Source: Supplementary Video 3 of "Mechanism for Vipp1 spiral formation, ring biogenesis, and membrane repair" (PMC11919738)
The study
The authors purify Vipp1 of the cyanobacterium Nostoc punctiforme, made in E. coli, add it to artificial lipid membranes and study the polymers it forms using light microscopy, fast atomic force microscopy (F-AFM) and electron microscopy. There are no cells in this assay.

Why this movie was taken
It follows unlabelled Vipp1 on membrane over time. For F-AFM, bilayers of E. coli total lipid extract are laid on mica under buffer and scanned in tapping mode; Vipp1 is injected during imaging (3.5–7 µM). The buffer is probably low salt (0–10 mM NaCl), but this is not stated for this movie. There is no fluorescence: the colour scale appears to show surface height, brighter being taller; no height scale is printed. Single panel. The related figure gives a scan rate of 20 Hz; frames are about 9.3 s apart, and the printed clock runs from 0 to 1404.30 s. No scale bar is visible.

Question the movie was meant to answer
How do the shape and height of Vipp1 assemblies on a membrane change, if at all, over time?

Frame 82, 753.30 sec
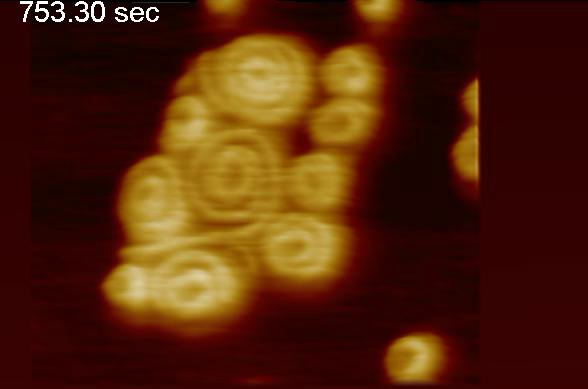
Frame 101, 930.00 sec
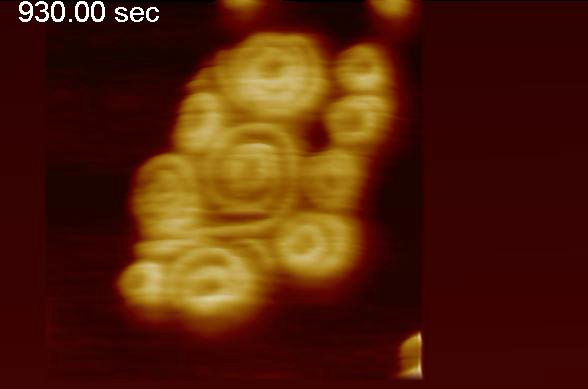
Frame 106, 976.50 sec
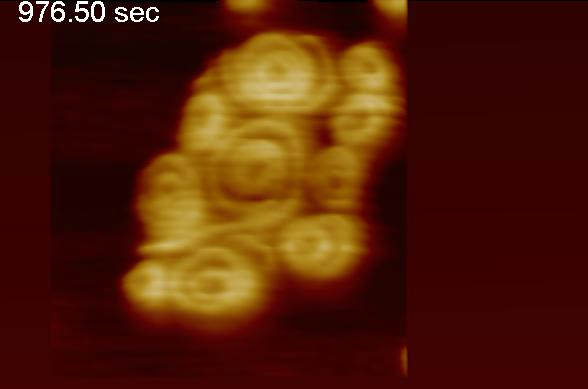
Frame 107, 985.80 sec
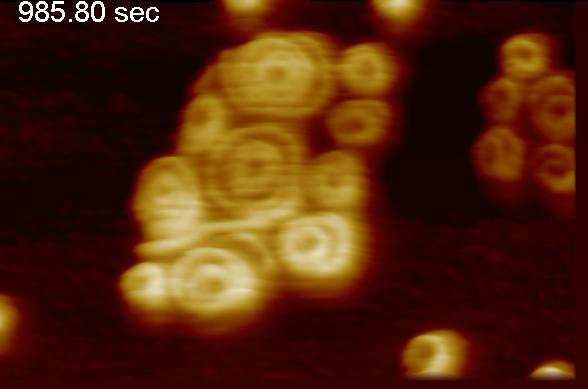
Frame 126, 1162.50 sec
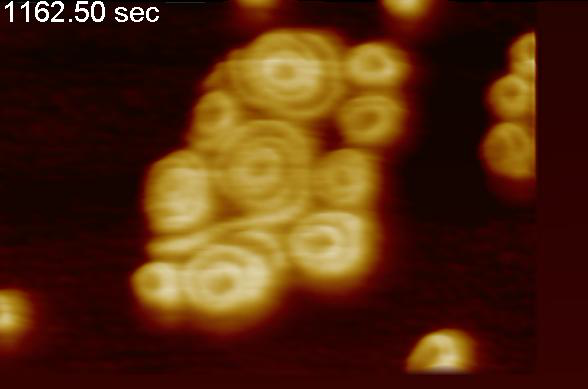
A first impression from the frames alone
A flat, open multi-turn assembly becomes a compact, tall, closed-looking body while its footprint seems to shrink. Seen: from about 177 to 753 s this assembly is a broad ring with resolved inner turns. It loses its single opening by about 809 s and shows uneven inner ridges until about 1107 s. By about 1135-1200 s it is a smoother upright oval, among the tallest objects, with gaps around it. It looks slightly narrower than before. Inference: a planar polymer may be converting to a three-dimensional one, with turns stacking or doming, because height appears to rise as footprint falls. Simple inward filling would not predict the narrowing. Squeezing by the central assembly is an alternative. Scan levelling changed at 985.8 s, but the compaction at about 1107-1135 s falls within a run without a jump in scan width.

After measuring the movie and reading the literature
A filled protein coil narrows without doming
One coiled patch of the bacterial protein Vipp1 on a membrane fills in early and slowly becomes narrower, and a strand then separates from its base between two successive frames, which makes it look compact although it does not rise above a neighbouring ring at that moment.

The first reader thought that an open, flat Vipp1 coil became a compact, tall, closed body, perhaps by stacking or doming. One coil in one movie does change, but the 3D reading is not supported. Raw heights and trace/retrace, which would settle it, are not supplied.

Three processes at different times were merged. First, the coil fills early. Its height relative to the lower ring rises from 0.62 to 0.985 by frames 60-80 and is 0.88-1.00 afterwards, so it had reached its neighbour's height before the claimed conversion. The brightness jumps at frames 107 and 138 reach other objects too. A pit about 0.3 deep remains to the end, so the body is not closed, and turns stay visible after flattening.

Second, it slowly narrows, by 19% on one measure but only 8% on another. Its area is about unchanged with a fixed lower cut and 12% lower by an outline with an unstable edge, so footprint loss is not established. The neighbouring central assembly widens by about a third meanwhile. Squeezing is plausible, but when slow trends are removed width and the neighbour's edge are uncorrelated (r = 0.11), so cause is untested. Image distortion is less likely: five horizontal landmark separations grow by 3-7% rather than shrink. Two small control rings also measured 10% narrower, which warns against trusting the smaller figure.

Third, one sharp event occurs at 1106.7-1116 s, away from the scan jumps. A strand that had merged with the coil's lower-right corner becomes separate, and a seam opens. The seam ratio falls from 0.85 to 0.67 and stays low, while control regions do not stand out. This gives the look of sudden compaction: the formerly merged base no longer counts as part of the body. Relative height is 0.956 before and 0.964 after. Breakage, sideways unsticking and dislodging by the tip cannot be told apart.

In Video 1, one measured coil also fills and gains relative height, but does not narrow, and no such seam was seen; Video 2 does not resolve such coils.

The paper uses this movie in Fig. 3b and reports height rise on maturation, ring detachment, merging turns and branching. The oval is visible there but not discussed in the passages read. Opened source images do not add it. The nearest precedent opened outside the paper is Snf7 doublets splitting by breaks in the linking filament; the VIPP1 AFM paper by Pan et al. could not be read. What remains is a single unreported separation of a strand from a maturing coil, of low interest.

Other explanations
1. Planar-to-3D conversion. For: smooth and bright late; the paper reports about 1 nm protrusion of central rings by tilt; the ray outline shrinks 12%. Against: no height step at the event, pit remains. A small tilt is not excluded. About 8%. 
2. Display or levelling for the brightening. Gain changes at 107 and 138 reach other objects. It accounts for much of the late brightness (about 80% for that part), not the seam. 
3. Scan distortion for the narrowing. Tested: five horizontal landmark separations grow 3-7% and three vertical ones change -2 to +2%, the wrong sign for a horizontal squeeze. About 5%; still, one small ring and the mid-left ring also measure 10% narrower in x, so part of an 8-10% change may be edge-measurement error or tip change. 
4. Subunit loss. Relative volume 4522, 4368, 4408, 4430, 4458 after frame 114 shows no clear loss, but the smaller ray area leaves it open. About 7%. 
Seam cause (inference): sideways unsticking about 60%, strand break or tail abscission about 25%, tip dislodging about 15%. Trace/retrace is needed and unavailable.

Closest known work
Nearest opened: PMC11919738 (source): same movie; height rise on maturation, central-ring abscission, turn merging, sheet branching. Left as new: one whole multi-turn coil becoming oval and a strand separating from its base. 
PMC9023468 (opened, passages): Snf7 by HS-AFM; doublets split through breaks in the linking filament, neighbours may hinder spiral curvature, buckling on soft support but never on mica. Same: ESCRT-III spirals separating at a link. Differs: Snf7, isolated doublets, break seen. 
PMC7577978 (opened, passages): flat IM30 carpets, 0.7-1.9 nm; no spiral time course in the passages read. 
PMC13051332 (opened, passages): review; Vipp1 spirals, Snf7 polygons when dense. 
PMC11762370 (Pan et al. 2025, VIPP1 on bilayers): could not be opened and may already contain this. 
PMC11919686, PMC8281802: search results only, not opened.

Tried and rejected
Phase correlation left residual shifts; replaced by template matching. The seam locator jumped between valleys at y 235 and 255; a fixed-row ratio was used. Object-centred heights were unusable: the target's jumps between 62 and 85 px as the seam is or is not taken as its edge, and several control widths jump with the valley chosen (top small ring +65%, lower ring +46%) or are pinned at the search limit (second ring), so the control widths are weak and the landmark separations are preferred. Ray outline: unstable lower edge. Video 1 width switched valleys. Heights in nm were not derived.

